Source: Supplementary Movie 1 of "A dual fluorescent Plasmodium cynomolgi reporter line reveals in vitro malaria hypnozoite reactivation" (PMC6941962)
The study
The authors made a transgenic line of the monkey malaria parasite P. cynomolgi (M strain) carrying a centromere plasmid with two fluorescent reporters, GFP under the constitutive hsp70 promoter and mCherry under the promoter of the liver-stage gene lisp2. They use it to follow living parasites through the life cycle, especially in the liver.

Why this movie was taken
It is part of the basic characterisation of the line in the blood. A drop of blood from a rhesus monkey infected with the transgenic parasites was filmed live, ex vivo, on an inverted fluorescence microscope. Single panel: green fluorescence over a grey transmitted-light image. Green is GFP made by the parasites; the grey cells are rhesus red blood cells. The parasite stages of interest are blood-stage schizonts and merozoites, the small forms they release. No drug treatment of the sample is described. Frame interval, total duration and scale are not given; many frames in the file are repeats (about 50 distinct of 424).

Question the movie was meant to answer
How do the GFP-labelled blood-stage parasites behave around red blood cells over time, and do their position, shape or contact with the cells change?

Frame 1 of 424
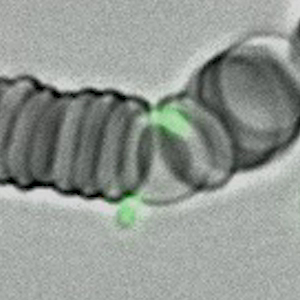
Rhesus red cells and blood-stage *P. cynomolgi* share this drop of blood. In the blood cycle, a parasite multiplies inside a red cell as a schizont, then ruptures it to release merozoites that must quickly enter new cells. From other *Plasmodium* species, a merozoite is known to attach, often deform the host membrane, turn its apical end toward it, form a tight junction and drive itself inside by its actomyosin motor (PMC10393984, PMC4344246). GFP from the constitutive hsp70 promoter marks the parasites but does not by itself distinguish stage or show whether one is inside a cell. The movie asks whether these contacts change.

At the start, the red cells lie face to face in a rouleau, the stacking that plasma proteins promote in still blood, so parasites here have mainly cell rims and gaps to touch. One compact parasite sits outside the stack against a rim; at about a fifth of a red cell's width, it is probably a free merozoite. A larger, elongated GFP body lies where two stacks meet at an angle, and could be one parasite or several close together. Between those stacks, a pale area with a thin outline is only slightly darker than plasma and paler than the red cells. It might be a red cell emptied of haemoglobin by parasite exit, a thin or bent part of an intact cell, or simply a gap edged by a membrane. Neither rupture nor entry is shown yet.

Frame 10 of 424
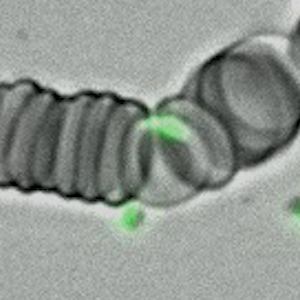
The free parasites are still outside the red cells, and their contacts look loose. The compact one stays beneath the rouleau, shifting only slightly along the rim toward the gap between stacks, while the neighbouring rim shows no clear indentation or wrapping. It is probably tethered weakly or jostled by Brownian motion and flow. In other *Plasmodium* species, committed entry follows firm apical attachment, which cannot be resolved here. A dense body now shows beside its GFP, most likely the parasite itself, displaced because it moved between the two exposures.

A second compact parasite has come into view in the plasma, away from any red cell, so it is probably another free merozoite drifting in.

The elongated GFP body has tilted and now bridges the end cells of both stacks. It could be a flexible parasite, or several adhering merozoites, shifting as the stacks flex. The pale, membrane-edged area persists, still compatible with either a ghost or a gap; no rupture or entry is visible.

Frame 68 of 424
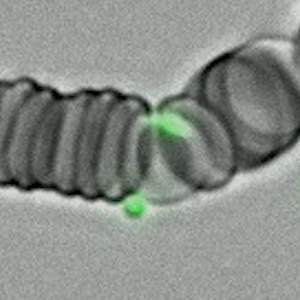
The compact parasite now seems held at the red-cell surface rather than merely passing. It closes the small gap to the rim early in this interval, then stays at the corner where the last cell of the stack meets the pale area. Its outline varies between rounded and elongated without a trend, as expected if an ovoid merozoite rocks on a flexible attachment, though motion blur could contribute. The host rim is not visibly indented and the GFP remains outside, so this is adhesion at most, with no sign of entry.

The second parasite wanders at the edge of view and is gone by the end. Unattached, it drifts in the plasma, which makes the first one's persistence more telling.

The elongated GFP body keeps bridging the two stacks, so it is probably wedged or adherent there. The pale area keeps a thin, outward-curving border, which favours a membrane-bound ghost over an open gap, but its origin remains unseen.

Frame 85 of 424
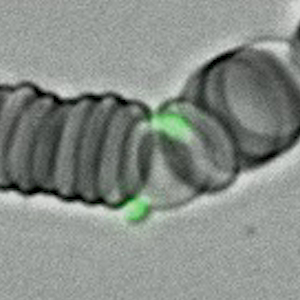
The compact parasite stays at its corner while the red cells beside it move, so it is not simply riding on the rim. The left-hand rouleau sinks by about a quarter of the parasite's width while the far cells of the other stack barely move, so the chain is flexing at the junction rather than the whole field drifting. The parasite follows by only a small part of that distance, and ends beside the lowered rim of the last cell, at the edge of the pale area. Firm attachment to that rim should have carried it further. A loose or flexible contact, or contact with the pale area's border, is therefore more likely.

It goes from nearly round to slightly oval, with one end against that corner. This is probably an ovoid merozoite rocking on its contact, as before. The host rim neither dents nor wraps around it, so there is still no sign of entry.

The border of the pale area stays curved and continuous as the cells flex, as a flexible membrane joined to its neighbours would. The elongated GFP body still bridges the stacks, so its contacts appear to tolerate this movement.

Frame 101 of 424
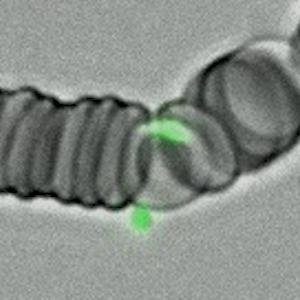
The compact parasite swings outward from the red cells while apparently keeping hold at one end, so its contact is narrowing rather than deepening into entry. It first stretches out from the corner with its far end pointing into the plasma, then hangs below the junction of the last red cell and the pale area, touching by little more than its near tip. The left rouleau sinks a little further, but the parasite moves outward by nearly half its width, well beyond the rim's movement, so it is not just being carried along. It is probably pivoting on a small, flexible attachment. In other *Plasmodium* species, merozoites reorient to bring the apical end to the host, but its poles cannot be identified here and the host membrane stays undented. It ends as an upright oval, its long axis pointing away from the cells, as a merozoite held near one tip would.

The elongated GFP body tilts as its end beside the left stack drops with those cells while the other end stays put, which supports contact with both stacks.

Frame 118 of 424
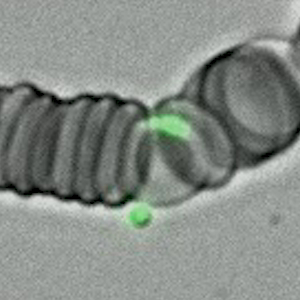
The compact parasite remains at the red-cell surface without progressing to either detachment or entry. As the left rouleau rises back slightly, the parasite also shifts that way, but by less than the rim. It keeps its place below the corner of the last red cell and the pale area, with at most a narrow contact there. A short, flexible tether would explain this partial following, though shared fluid flow could also contribute.

The parasite's dense body first appears offset from its GFP, then nearly coincides with it as a compact, round form. This probably means it was still swinging between exposures and then slowed or turned end-on, rather than truly changing shape. The host rim still neither dents nor wraps around it. The outward swing noted before now looks like part of a back-and-forth rocking, not the start of release.

The elongated GFP body rises with the junction and still bridges both stacks, as a wedged or adherent body would. The pale area keeps its curved border.

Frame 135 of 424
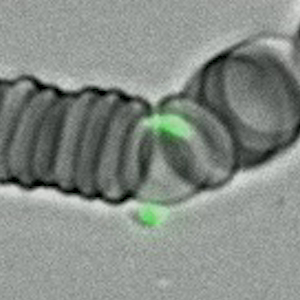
The compact parasite is still jiggling at the red-cell surface, and its contact now shifts from the corner of the last red cell to the border of the pale area. Its GFP moves sideways by about half the parasite's width and ends just under that thin border. On the way, its dense body lies first on the pale-area side of the GFP and then on the opposite side. A reversed offset suggests back-and-forth motion faster than the gap between the two exposures, not steady gliding, so the quieter, round state seen before was brief.

The whole rouleau rises, its far end about twice as much as its junction end, while the parasite stays at the same level and goes sideways, so the stack's motion does not explain the shift. Weak adhesion with Brownian rocking is the likeliest cause, and the anchor may be on the pale area's membrane instead of the last red cell. No denting, wrapping or entry follows.

The elongated GFP body still bridges the two stacks, with little change.

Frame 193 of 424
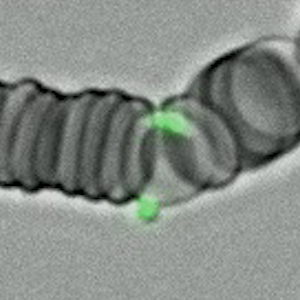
The compact parasite returns to the corner where the last red cell meets the pale area, so its move along the pale border was an excursion, not a lasting change of anchor. That weakens the idea that it is held only by the pale area's membrane. It first hangs just below the border, alternating between round and oval as before, and edges closer. At the end it sits snugly in the corner, rounded, just as the stacks slide sideways together. Its return is not simple carriage, because it ends up nearer the last cell's rim than before. A weak, flexible attachment that lets it swing out and settle back is the likeliest explanation. The corner may hold it better because it can touch two surfaces there.

Closer contact still does not mean entry: the GFP remains outside and the rim shows no clear dent or wrapping. The elongated GFP body keeps bridging the two stacks as they shift, consistent with being wedged or adherent.

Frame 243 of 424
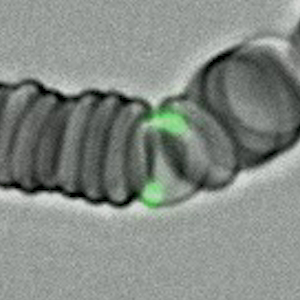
The compact parasite now moves inward at its corner, the first sustained shift toward the cells rather than rocking. It stays almost still at first, then creeps in and makes its largest step at the end, for a total of roughly two-thirds of its own width. The adjacent rim does not move inward with it, so this is not simple carriage. It ends between the last red cell and the pale area, overlapping that area, with the thin border meeting its outer side. The parasite, dark against the plasma until now, turns pale in transmitted light at the last step. It has probably changed depth, or what lies above and below it has changed.

This could be early entry into a pale, membrane-bound cell, but it could equally be wedging into a gap or lying above or below the membrane, since depth is unresolved. No wrapping or sealing is visible. The neighbouring red cells change too: the last cell's exposed face narrows to a strip, and the shaded face of the other stack's end cell begins to darken. Flexing or tilting cells might draw the parasite in; motor-driven penetration is only a possibility. "Outside" is therefore no longer certain with respect to the pale area.

The elongated GFP body still bridges the stacks; its late offset probably reflects movement between exposures.

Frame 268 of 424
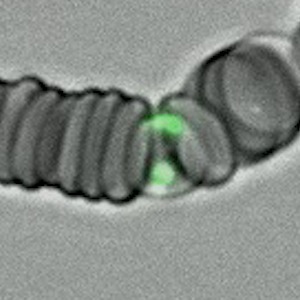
The compact parasite goes further inward and now lies between the end cells of the two stacks, fully inside the curved border of the pale area. It makes one abrupt step early, by about three-quarters of its width, then pauses and creeps deeper, covering about its own width in all. The last red cell's rim shifts far less, so stack flexing alone does not carry it there. The thin border now looks continuous on the parasite's outer side, making simple rocking at the corner an inadequate explanation.

The red cells facing the parasite change at the same time. The shaded face of the other stack's end cell narrows and darkens strongly, and the pale wedge between the two cells tightens. This may be host-cell deformation, or cells tilting as the junction closes; in *P. knowlesi*, deformation preceded every invasion filmed (PMC10393984), but the order here cannot be resolved.

Entry into the membrane-bound pale cell is therefore more plausible, but slipping above or below its membrane would look the same here. The parasite stays rounded, and no constriction or dent marks a crossing point. A bright spot without GFP persists between it and the border, too steady for motion between exposures alone; it may be a refractile pocket.

The elongated GFP body tilts a little but still bridges the stacks.

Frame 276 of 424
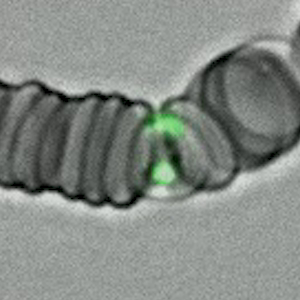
The compact parasite holds its place between the two end cells instead of making another inward step. Both stacks sink slightly and the left rouleau presses toward the junction, carrying the pale area's border with them. The parasite barely moves, so it ends a little farther inside that border, by perhaps a fifth of its width. This small gain comes from the cells moving around it, not from visible parasite propulsion. The elongated GFP body lags in the same way, so a delay between the two exposures could also explain part of it.

The parasite's outline narrows slightly toward the angle between the cells, as expected if it is settling into a wedge, though this is close to its earlier shape changes. The bright pocket behind it widens while the border stays continuous, so the parasite remains enclosed in projection. That fits either residence within a pale ghost or confinement above or below it; no constriction or membrane wrapping distinguishes them.

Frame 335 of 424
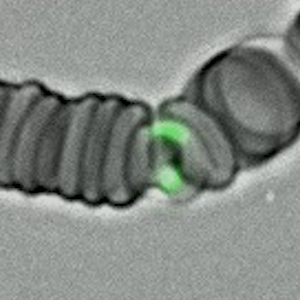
The compact parasite stays between the two end cells but slides sideways and slightly outward, so it is lodged there without being fixed. It is nearly still at first. It then moves away from the left rouleau by about half its width, and gives back only about a fifth of the inward distance it had gained. Along the way it lengthens briefly before rounding again. A parasite loosely held in the junction would do this, but so could one inside a flexible cell that is being squeezed, so the shift neither supports nor rules out entry.

The pale area's border changes more. During the slide it curls closely around the parasite's outer side, running from its base to the other stack, which is the nearest thing to wrapping so far; depth is unresolved, so the membrane could equally pass above or below it. By the end the arc on the rouleau side is lost, and the bright pocket there opens to the plasma, with a dark line between pocket and parasite. A membrane may have slipped off the rouleau or folded; a focus shift could also hide part of the rim. The enclosure noted before was therefore not stable, at least in projection.

The elongated GFP body shifts slightly toward the compact one and still spans the junction. The shaded faces of the end cells stay narrow and dark, so that change has lasted.

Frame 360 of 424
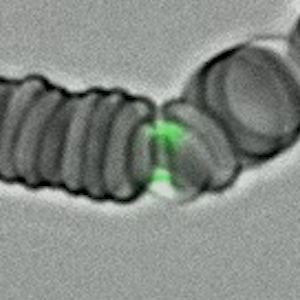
The compact parasite slides back toward the left rouleau at nearly unchanged depth, so its place in the angle between the end cells remains changeable. It first rounds up, then moves steadily sideways by about half its width, undoing the earlier slide. The rouleau rises and presses a little toward the other stack over the same period, so closing cells probably help wedge the parasite, although it moves against the rouleau's sideways shift.

At the end its GFP looks small and tapered, with the bright pocket grown on its outer side. The pocket is so bright that GFP lying over it would barely register, so the taper need not mean that the parasite shrank or lost GFP. A faint border again spans part of the pocket, so the earlier opening probably reflected a flexing or refocused membrane rather than permanent loss. No sealing supports entry.

The dark strip between the two GFP bodies fades while the other stack's end cell shows a broader face, suggesting that this cell tilts. The elongated body becomes patchier but still bridges the stacks.

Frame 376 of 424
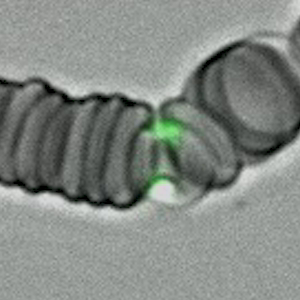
The compact parasite stays in the mouth of the junction, partly following the left rouleau outward rather than going deeper. That stack barely moves at first, then sinks, and the parasite's GFP sinks by about half as much, while the far cells of the other stack rise slightly. Flexing of the chain therefore explains much of the movement.

The bright spot on its outer side nearly doubles in area and becomes round, close to a merozoite in size, while the separate GFP-bearing body is no longer distinct and only a crescent of GFP shows over the spot's inner side. The parasite has probably begun to overlap or enter this pocket, whose brightness masks GFP in the overlay; the spot may even be the refractile parasite, tilted or out of focus. The crescent therefore shows neither shrinkage nor invasion.

A dark line now arches over the spot's inner side, continuing from the rouleau's rim toward the other stack. It could be a red-cell rim indented around the spot, or refraction at its edge. The pale area's thin arc persists beside it. The dark line between the GFP bodies sharpens again as the end cells tilt back or refocus. The elongated GFP body becomes slightly more compact but still bridges the stacks.

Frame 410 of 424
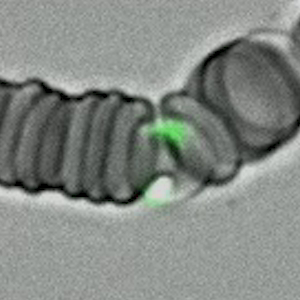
The compact parasite backs outward toward the plasma, by about half its width, early in this interval, and then rocks at the mouth of the junction. Its GFP leaves the dark arch on the inner side of the bright spot and then forms a fringe mainly around the spot's outer and rouleau sides. A fringe like this is expected if GFP is now centred on the spot, whose brightness hides the middle, so I favour the spot now being or overlying the parasite. The pocket that lay beside the parasite before has probably been occupied by it. Its GFP shows little sign of real loss.

The spot also stretches from round to oval along the last cell's rim, its outer end facing the plasma. An ovoid merozoite turning against that surface would do this. The rouleau wavers and finally rises a little while the parasite largely stays put, so the contact still allows slippage. The dark arch stays on the spot's inner side, but it could be a red-cell rim or refraction, not host membrane wrapping. The outward move speaks against a parasite settled deep inside a cell, although depth remains unresolved.

The elongated GFP body arches slightly more but still bridges the stacks.

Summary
In the blood cycle, *Plasmodium* schizonts rupture their host red cells and release merozoites that must attach to and enter new ones. Here, GFP from the hsp70 promoter marks a compact parasite, probably a free merozoite about a fifth of a red cell wide, and a larger elongated body at the junction of two red-cell stacks. The stacks offer mainly rims and gaps for contact.

From frames 1 to 193, the compact parasite rocks at the rim, swings outward (101) and settles back into the corner beside a pale, thin-bordered area (193). A second free parasite drifts out of view by frame 68. From 193 to 276, the compact parasite moves inward by about one and a half of its widths, with the largest step just after 243, and crosses in projection inside the pale border. It turns from dark to pale, and the facing red-cell surfaces narrow and darken, a change that largely lasts. It then slides sideways and back (335, 360), giving back only about a fifth of its gain, until after 376 it backs outward by about half its width to the junction's mouth (410). Weak adhesion and thermal motion probably explain the early rocking; flexing stacks alone do not explain the inward step. The elongated body changes tilt and outline but bridges the stacks throughout.

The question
The movie answers this partly. Position and contact clearly change: the compact parasite goes from a red-cell rim (frame 1) to a narrow contact (101), a corner (193) and the space between end cells (268–376), then back to the junction's mouth (410). Its outline alternates between round and oval, but rocking, tilt and delay between exposures can explain that. The elongated body keeps its place.

The authors caption the movie as a merozoite invading a red cell. The inward move and the change in the facing cells fit an invasion attempt, but completed invasion is not demonstrated. Enclosure at 268–276 was not stable, a border curling round the parasite (about 318–326) and a dark arch beside it (from about 368) could be wrapping or overlap in depth, and no sealing was resolved. Schizont rupture is not seen. Depth, parasite stage and actual speeds remain unknown.

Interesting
1. The compact parasite stays near the same junction while another drifts away, yet its in-and-out position does not follow the rim beside it. This could mean weak, flexible receptor-mediated adhesion, or trapping by geometry. Confidence in persistence is high, in adhesion low to moderate. Optical tweezers could measure detachment force, with receptor-blocking antibodies and inert beads as controls.

2. The inward move at 193–268 exceeds the rim's movement and coincides with a lasting change in the facing red cells, then partly reverses after 376. It could be entry or an abortive attempt, in which the parasite deforms its host, or passive wedging as the cells tilt. Confidence in the move and the later reversal is moderate to high, in their cause low. Fast three-dimensional imaging with a red-cell membrane dye, with and without cytochalasin D, would help separate them.

3. A thin, curved border encloses the pale area, which is only slightly darker than plasma. It could be a haemoglobin-depleted ghost left by parasite exit, a cell lysed otherwise, or the mouth or edge of a bent or tilted cell. Confidence in a membrane is moderate, in parasite exit low. Membrane and haemoglobin imaging, started before rupture, would test its origin.

